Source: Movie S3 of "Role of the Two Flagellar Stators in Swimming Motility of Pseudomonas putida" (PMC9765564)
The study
The authors delete one or both of the flagellar motor stators, MotAB and MotCD, in the soil bacterium P. putida, which carries a bundle of several flagella at one cell pole. They examine swimming in liquids of different viscosity and in semisolid agar, a fluid-filled porous mesh.

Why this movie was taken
It is the ΔmotAB example (MotAB deleted, MotCD present) in a set of dual-color recordings in agar that also covers the wild type and ΔmotCD. Flagella are labeled with Alexa 488 maleimide and the cell body with FM 4-64; the display colors are not stated, but green for flagella and red for cell body is likely. The bundle can push, pull or wrap around the body. Fluorescence was recorded close to the surface at 100 frames per second with a 60× objective. The agar was probably 0.25%. There is no printed clock or scale bar, and many frames of the file are duplicates.

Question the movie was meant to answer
Where does the flagellar bundle lie relative to the cell body, and how does the cell move, over time in agar?

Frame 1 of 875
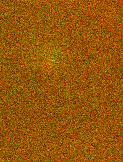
Pseudomonas putida swims with a tuft of helical flagella anchored at one cell pole. Each filament is turned by a rotary motor, in which membrane-bound stator units convert ion flow (protons, in the related P. aeruginosa) into torque on the rotor. When the filaments turn together they form a bundle. Depending on rotation direction and load, this bundle pushes the cell from behind, pulls it from the front, or folds back and wraps around the body like a screw thread. This ΔmotAB cell lacks one stator type, so any active rotation must be powered by MotCD. Agar adds a second challenge, because its mesh can stall or trap a cell and force it to reverse or back out. The recording therefore asks which bundle arrangements MotCD can sustain here and whether they move the cell. Alexa 488 marks the filaments and FM 4-64 the cell membrane.

At this moment flagellated material is present but out of focus. A diffuse patch in the Alexa 488 label stands clear of the camera noise, while the FM 4-64 signal at the same place is only marginally above it. This is probably a cell lying deeper in the agar or approaching the focal plane. Neither bundle position nor movement can be judged yet.

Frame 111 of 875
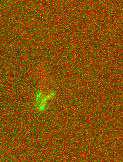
The MotCD-only cell comes into focus tipped and held, then moves with its flagella probably wrapped around the body, and is now throwing that wrap off. At first the FM 4-64 body looks short, and the Alexa 488-labelled filaments almost coincide with it once a small fixed shift between the two label images is allowed for. For about 40 frames neither label moves, probably because agar holds the cell at a steep angle to the focal plane.

The body then swings into the plane and travels nearly half a body length along its long axis, with filaments lying along it. In other work, wrapped P. putida turn their bundle clockwise and swim with the flagellated pole leading [PMC5711944], which fits this movement.

The advance then stops. The filaments hold an open C at the leading pole for about ten frames, as if rotation had slowed or paused. They are now flung into a kinked Y ahead of that pole, while the body emerges on the opposite side. In P. putida, unwrapping into a push starts with a loop opening near the hook when the motors reverse [PMC5711944]. A loop being released explains the kinks better than snagged or independent filaments, although the direction of rotation is not visible.

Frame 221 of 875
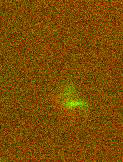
The MotCD-only cell runs through three bundle arrangements: it unwraps into a push, reverses into a pull, and then probably wraps its flagella around the body. As the kinked tuft straightens, the FM 4-64 body is driven more than half a body length away from it within about a dozen frames. It then stops with the bundle stretched out behind, probably pushing against agar.

After about 40 frames with almost no displacement, the body retraces that path, with the Alexa 488-labelled bundle extended ahead of it. The cell is now pulled out by the way it went in. Other work links pushing to counterclockwise and pulling to clockwise rotation [PMC5711944], so the motors probably switched direction.

The pull lasts about 20 frames. The bundle then curls into a ring at the leading pole and folds back until it coincides with the body, which continues in broadly the same direction. The hook and two arms are therefore stages of wrapping rather than filaments bent by drag. A strong bend near the pole without a reversal is the known route from pulling to wrapping in P. putida [PMC5711944], attributed to torque or load. MotCD alone thus appears to drive all three arrangements here, although filaments on the far side of the body cannot be separated.

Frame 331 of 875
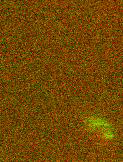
The MotCD-only cell screws itself forward with its flagella probably wrapped around the body, covers about one body length, and then stops while the bundle keeps turning. The Alexa 488-labelled filaments stay over the FM 4-64 body throughout. The small sideways gap between the labels matches the fixed image shift seen when bundle and body lay end to end. The cell keeps the heading of its earlier pull but moves at roughly half that speed. Other work also finds wrapped P. putida slower than pullers, about 15 against 29 µm per second [PMC5711944].

The filament image cycles through a zigzag, two separate oblique segments and an arch, returning to a similar form about every four to six frames. A helix turning around the body would look like this; bending against fibres would not repeat so regularly. The true rate may be faster, because the pattern is close to the sampling limit.

Travel ends about two thirds of the way through the interval, yet the shapes continue to alternate. The motors are therefore probably still delivering torque against a blocked body, so agar, rather than motor arrest, explains the stop. Encirclement is inferred, because the far side of the screw is not resolved.

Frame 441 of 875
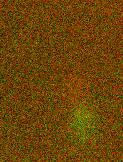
The MotCD-only cell gives up its stalled wrapped arrangement, unwraps, and backs away body-first with the tuft behind it: a second reversal by unwrapping. For about the first 30 frames the Alexa 488-labelled filaments still cycle over the FM 4-64 body, but the cell gains no ground. The pattern then slows for a few frames, and the filaments gather into a ring at the pole that had been leading.

The body slides out of the other side and moves nearly one body length back along its earlier route within about 30 frames, faster than it travelled while wrapped. The tuft meanwhile stretches out behind it. This is the wrapped-to-push sequence known in P. putida, in which motor reversal opens a loop near the hook [PMC5711944]. It would help a cell back out of a dead end, since the bundle need not turn the whole cell around.

The cell then stalls again and pivots. Its long axis turns by about 40 degrees, with the tuft sweeping through roughly half its own length while the centre of the body moves little. A body pinned by agar with its bundle levering around it fits this swing. Both labels have blurred, so the cell has probably also moved or tilted out of focus.

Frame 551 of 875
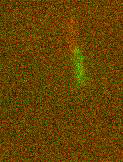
The MotCD-only cell breaks out of its stall and swims body-first, with its flagellar bundle trailing: the longest pushing run in the movie so far. At first the cell barely advances and the tuft is a broad haze behind the faint FM 4-64 body, so the agar is probably still holding it. It then gathers speed and covers about 1.3 body lengths, fastest shortly before the end of the interval. The order of body ahead and filaments behind holds throughout, which rules out pulling and argues against wrapping during this run.

The run follows the new long axis set by the preceding pivot rather than the line on which the cell had backed out. The pivot therefore turned the cell onto a passable path, whether by active levering or by chance.

As the cell speeds up, the Alexa 488 signal narrows into a long, slightly sinuous bundle nearly in line with the body. Filaments turning together as one helical propeller would look like this, though return to focus also sharpens them. MotCD alone therefore probably powers pushing through an open pore, with counterclockwise rotation inferred from other work.

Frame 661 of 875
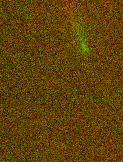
The MotCD-only cell extends its push by a little less than another bundle length, then stalls again, probably where its body meets agar fibres. In roughly the first half of the interval the FM 4-64 body leads and the flagellar tuft follows steadily. After that the tuft hardly moves. The sustained order of body ahead and filaments behind strengthens the case for MotCD-powered pushing.

During the run and after it stops, the trailing bundle passes repeatedly between slanted, straight and kinked shapes, as a turning helix would. The motors are thus probably still working against the blocked body, although the true rate of rotation is not resolved. The small hook at the free end is one of these passing shapes, so it need not mean that a filament has snagged. The body and adjoining filaments fade while the far end stays brighter, so the front has probably tilted out of focus. The tuft still trails, with no clear reversal or wrapping, although part of the body now lies beyond the field.

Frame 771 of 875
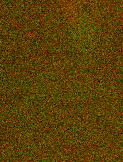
The MotCD-only cell remains stalled, body first, with its flagellar tuft trailing, and its push produces no further net advance. A weak FM 4-64 haze stays ahead of the filaments near the edge of the field, while the tuft's free end sways only slightly. The small hook opens into a slanted, gently curved bundle, so that bend was temporary. Residual rotation, flexing against agar fibres or a change in tilt could each explain this; the frames do not show whether the motors are still turning.

Later the Alexa 488 signal fades and ends as a broad, faint haze. The tuft had already dimmed and sharpened again earlier in this stall, which favours the cell tilting or moving out of focus over bleaching alone. Filament splaying could add to the haze but cannot be separated from defocus. Nothing shows a reversal, pull or wrap, so the mesh is probably still blocking the cell, although movement in depth could be hidden.

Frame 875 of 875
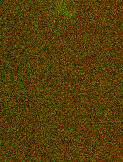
The MotCD-only cell escapes its last stall by continuing to push, and it swims out of the field body first on a new heading. At first the flagellar tuft gains no ground while its Alexa 488 signal returns, fades and returns again. This recovery rules out bleaching as the main cause of the earlier haze and fits a cell tilting or rocking in depth while still held by agar. The bundle also swings sideways, by roughly 40 degrees, before the run. It then resolves as one S-shaped helix behind the faint FM 4-64 body, and body and tuft leave obliquely to the direction of the previous push. A pivot thus precedes this release, as it did the earlier push. The last trace is a faint, unfocused remnant of the tuft.

No reversal or wrapping occurs before the release, so sustained MotCD thrust, probably helped by the rocking and the swing, worked the body into an open pore. This contrasts with the earlier escapes, in which the cell reversed by unwrapping or by pulling. For this one cell, MotCD supports repeated pushing, one pull, and two episodes in which the filaments are most probably wrapped around the body.

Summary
*P. putida* swims by turning a polar tuft of helical filaments with motors powered by MotAB or MotCD stators; this ΔmotAB cell has only MotCD. Times are frame numbers, because the file's timing is uncertain. The cell comes into focus tipped and held, then moves nearly half a body length with filaments probably wrapped around it (about 65 to 107). It unwraps and is pushed body-first until agar stops it (109 to 161). It reverses, is pulled out tuft-first (161 to 183), and the bundle curls at the pole and wraps (183 to 199). The wrapped cell advances more than a body length by 301, then stalls while the filament pattern keeps cycling. Unwrapping again (367 to 383), it backs off almost a body length, stops, and pivots by 441. A long push with the bundle trailing follows (485 to about 610). After a last stall to about 810, it leaves body-first on a new heading. MotCD alone therefore probably powers pushing, pulling and wrapped swimming.

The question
The movie answers the question well for one cell. The bundle trails the FM 4-64 body during pushes (109 to 161, 367 to 875), leads it during one short pull (161 to 183), and lies over it, most probably wrapped, at about 65 to 107 and 195 to 367. Wrapping is inferred: the two labels coincide once their fixed image shift is removed, the flagellated pole leads, and the filament shapes repeat every four to six frames. The far side of the screw is not resolved. Wrapped travel is roughly half as fast as the pull, as reported elsewhere [PMC5711944]. Runs alternate with stalls. Example recordings of the wild type and ΔmotCD also show bundles both extended from and folded over the body, so single cells cannot show what losing MotAB changes. Other work reports wrapping less than half as often in ΔmotAB cells in agar [PMC12205082].

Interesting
First, the wrapped bundle keeps cycling while the cell gains no ground (301 to 361), then slows and unwraps. The stall probably reflects the mesh, not motor arrest. In *P. aeruginosa*, MotCD units stay engaged better under load and give more torque near stall than MotAB [PMC11633141]; the same might hold here. Confidence is moderate for rotation, low for the stator cause. Faster imaging with fluorescent MotCD would test it.

Second, changes of axis precede escapes. The cell pivots by about 40 degrees (421 to 441) and its next push follows the new axis; the bundle swings again before the exit (781 to 829). Confidence in the reorientation is moderate; in its usefulness, low. Three-dimensional tracking in labelled agar could ask whether pivots aim cells at open pores.

Third, both wrapped episodes end in unwrapping and body-first movement back the other way, while the pull turns into a wrap without reversing. Wrapping may therefore let a blocked cell try one direction and then back out. Confidence in the sequence is moderate; in its purpose, low. Comparing escape times of many cells with and without wrapping would test this.

